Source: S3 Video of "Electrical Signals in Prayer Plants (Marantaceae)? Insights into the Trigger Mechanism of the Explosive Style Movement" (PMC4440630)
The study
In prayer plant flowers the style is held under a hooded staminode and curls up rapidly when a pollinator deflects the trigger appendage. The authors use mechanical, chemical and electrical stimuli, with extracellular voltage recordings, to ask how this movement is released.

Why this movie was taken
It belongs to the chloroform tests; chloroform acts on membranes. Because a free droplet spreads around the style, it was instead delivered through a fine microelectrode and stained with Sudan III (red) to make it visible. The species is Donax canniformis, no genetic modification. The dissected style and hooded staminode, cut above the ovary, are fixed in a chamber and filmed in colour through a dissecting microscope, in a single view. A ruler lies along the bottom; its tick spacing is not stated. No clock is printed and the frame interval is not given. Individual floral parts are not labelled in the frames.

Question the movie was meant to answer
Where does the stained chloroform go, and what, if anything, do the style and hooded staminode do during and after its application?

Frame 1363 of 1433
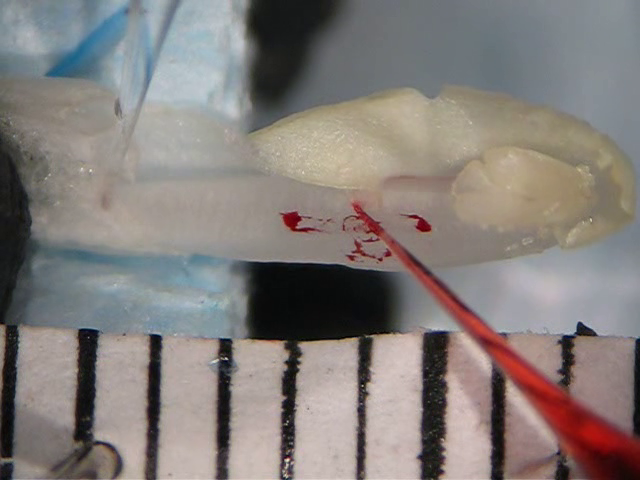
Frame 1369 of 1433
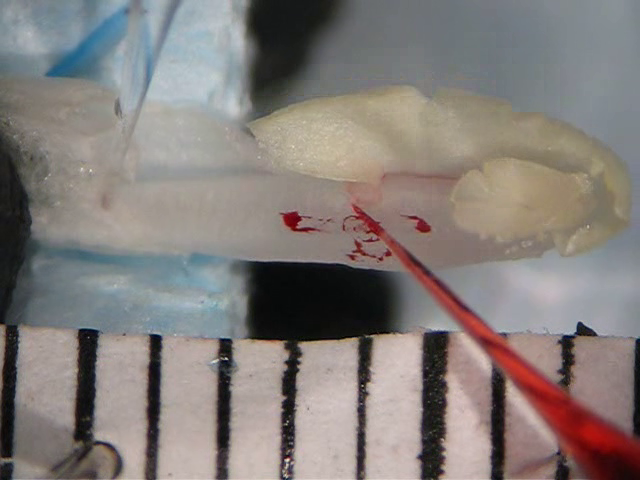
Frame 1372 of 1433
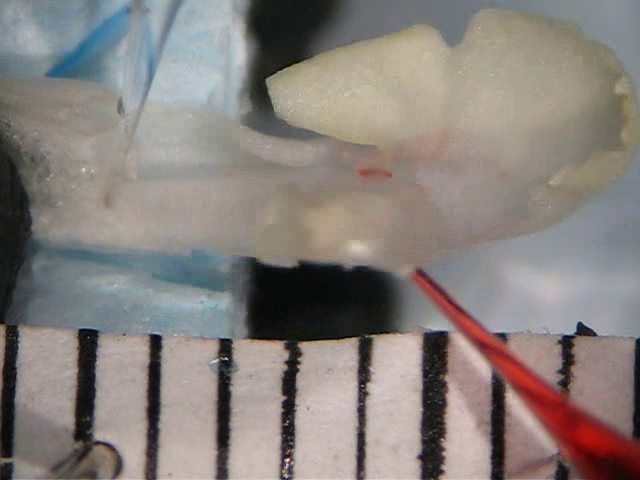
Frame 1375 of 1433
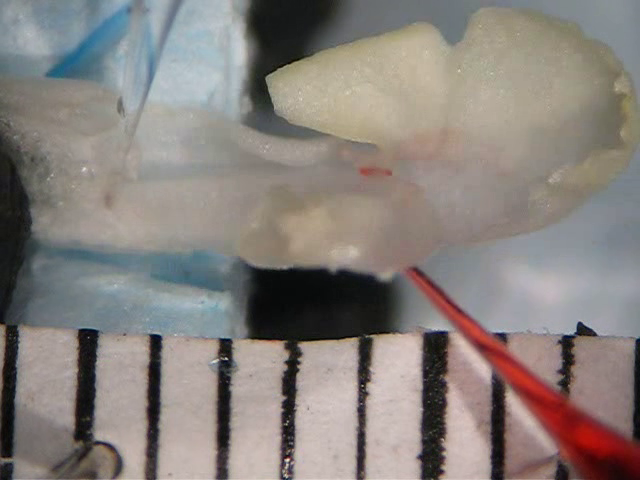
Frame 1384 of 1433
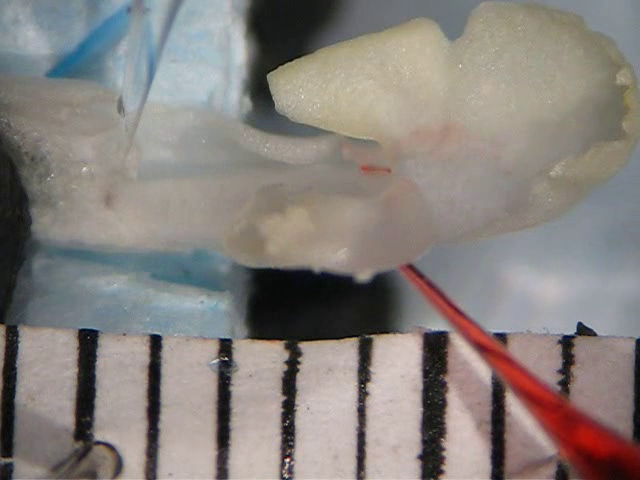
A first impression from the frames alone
Two-stage release: graded arching of hood and style precedes the explosive throw. Seen: between 1363 and 1369 the hood lobe rises while hood tip and style head dip, and the basal dye mark hardly moves, so the flower changes shape instead of tilting at the clamp as in the earlier shifts. The head leaves the hood only between 1369 and 1372. Inference: the style may begin to push before its latch gives way, or solvent may first soften the hood so that a still-stressed style deforms it. A separate pre-release phase would suggest a threshold, as in a snap or a slipping latch. Pressure from the microelectrode tip could also arch the hood.

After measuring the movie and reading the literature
Fluid under hood bends flower before style fires
In the one chloroform release filmed here, red-stained liquid seeps under the flap of a prayer plant flower's hood, and hood and style head then shift visibly while still together, for two sampled frames before the style springs free.

What cannot be settled comes first: this is one chloroform release in one flower, seen from one side in every third frame with no known frame interval. A separate stage with a threshold is therefore untested, and so is cause.

The observation itself holds. Between 1363 and 1366 the trigger lobe rises about 9 px and then stops, while the style head drops about 5 px and reaches 9 px at 1369; the hood tip drops 6 and then 7.5 px. The basal dye mark and ruler stay within 0.1 px and the electrode shaft within 0.2 px. The throw follows between 1369 and 1372. Only this event moves lobe and head in opposite directions; six earlier jumps move them the same way. The frames are not blends.

The first reader missed what comes before. Red liquid appears beside the basal plate at 1360 and colours the gap between style and hood by 1363, before any tracked part has moved more than about 1 px. Three earlier doses on the open style surface moved lobe, head and hood by no more than 1 px while they spread and dried. The best explanation is that liquid wedges under the basal plate and into the hood and frees the style head mechanically.

Some measurements speak against a simple story. Repositioning the electrode after 997 had shifted the head about 11 px up and 14 px right, so the flower may have been loaded, and some downward movement could be spring-back. Active pushing is unlikely, since the shaft is still. Solvent softening cannot be ruled out with a single liquid.

Of three other releases, one shows a comparable shift. In S1, also Donax, head and hood stay at zero until 115, then move 7 to 10 px at 117, before release at 119; there the glass tube pushes the lobe directly, so only head and hood count. Neither Goeppertia movie shows it: S2 is still up to 501 and in S4 the style is still up to 809. The claim is therefore limited to two Donax releases.

The source paper already gives the mechanism: chloroform flows under the basal plate and separates style and hood, citing this video, and slight hood deformation is assumed in natural release. None of its six figures shows the shift. The later histology paper, in the passages read, does not either. What is left as new is small: the measured order and size of a deformation that was assumed. High-speed film of fluid and trigger releases, with another low-surface-tension liquid and an electrode that does not touch the flower, would decide.

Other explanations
1. Active push by the electrode: shaft moves 0.0-0.2 px while parts move 5-9 px. About 0.03. 2. Spring-back from static load left by repositioning, freed when liquid lubricates the contact: head had been shifted about 11 px up and 14 px right since 997. Against: basal dye does not move and lobe goes the opposite way. About 0.1, and it may add to wedging. 3. Solvent softening of the hood: cannot be separated with one liquid; fast onset speaks against it. About 0.06. 4. Membrane response so the style pushes first: three earlier doses on the style surface gave no shift or release, and the paper rejects it. About 0.04. 5. Codec or blending artefact: weights 0.03-0.10, sharp edges. About 0.02. 6. First part of one continuous throw, with head and hood still coupled: not excluded; competes with the two-stage reading, not with wedging.

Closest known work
PMC4440630 (source, opened): same movie and same mechanism, fluid ingress separating style and hood. Different: hood deformation is assumed, not measured, and the frame-by-frame order is not given. PMC6309734 (opened, matching passages only): release is mechanical, movement takes 0.03-0.2 s and needs elastic instability; no pre-release shift in those passages. Five searches gave no other paper on it. Older Marantaceae papers cited by the source (Kunze 1984; Classen-Bockhoff and Heller; Pischtschan and Classen-Bockhoff) were not opened and may describe it. Left as new: only the measured order and size of the shift in one flower.

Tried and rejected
A search radius of 9 px clipped points; repeated with 18 px. Shoulder points (implausible sideways shifts) and the central head point (correlation 0.39) are not used. In a check the hood-tip and lower-tip tracks after 997 wander (correlation about 0.7) and are not used. The S2 head point is unreliable during the droplet (0.57-0.74), so a small shift there could be missed; it is usable only after about 401. Whole-movie gap redness is contaminated by earlier drops. Redness in a control patch at 1366-1369 (4.8-6.8) is partly codec or motion, so only 1360-1363 is used for timing. In S1 the lobe is moved by the glass tube, so my first claim that the whole pattern repeats was narrowed to head and hood. Frame interval unknown: no speeds.

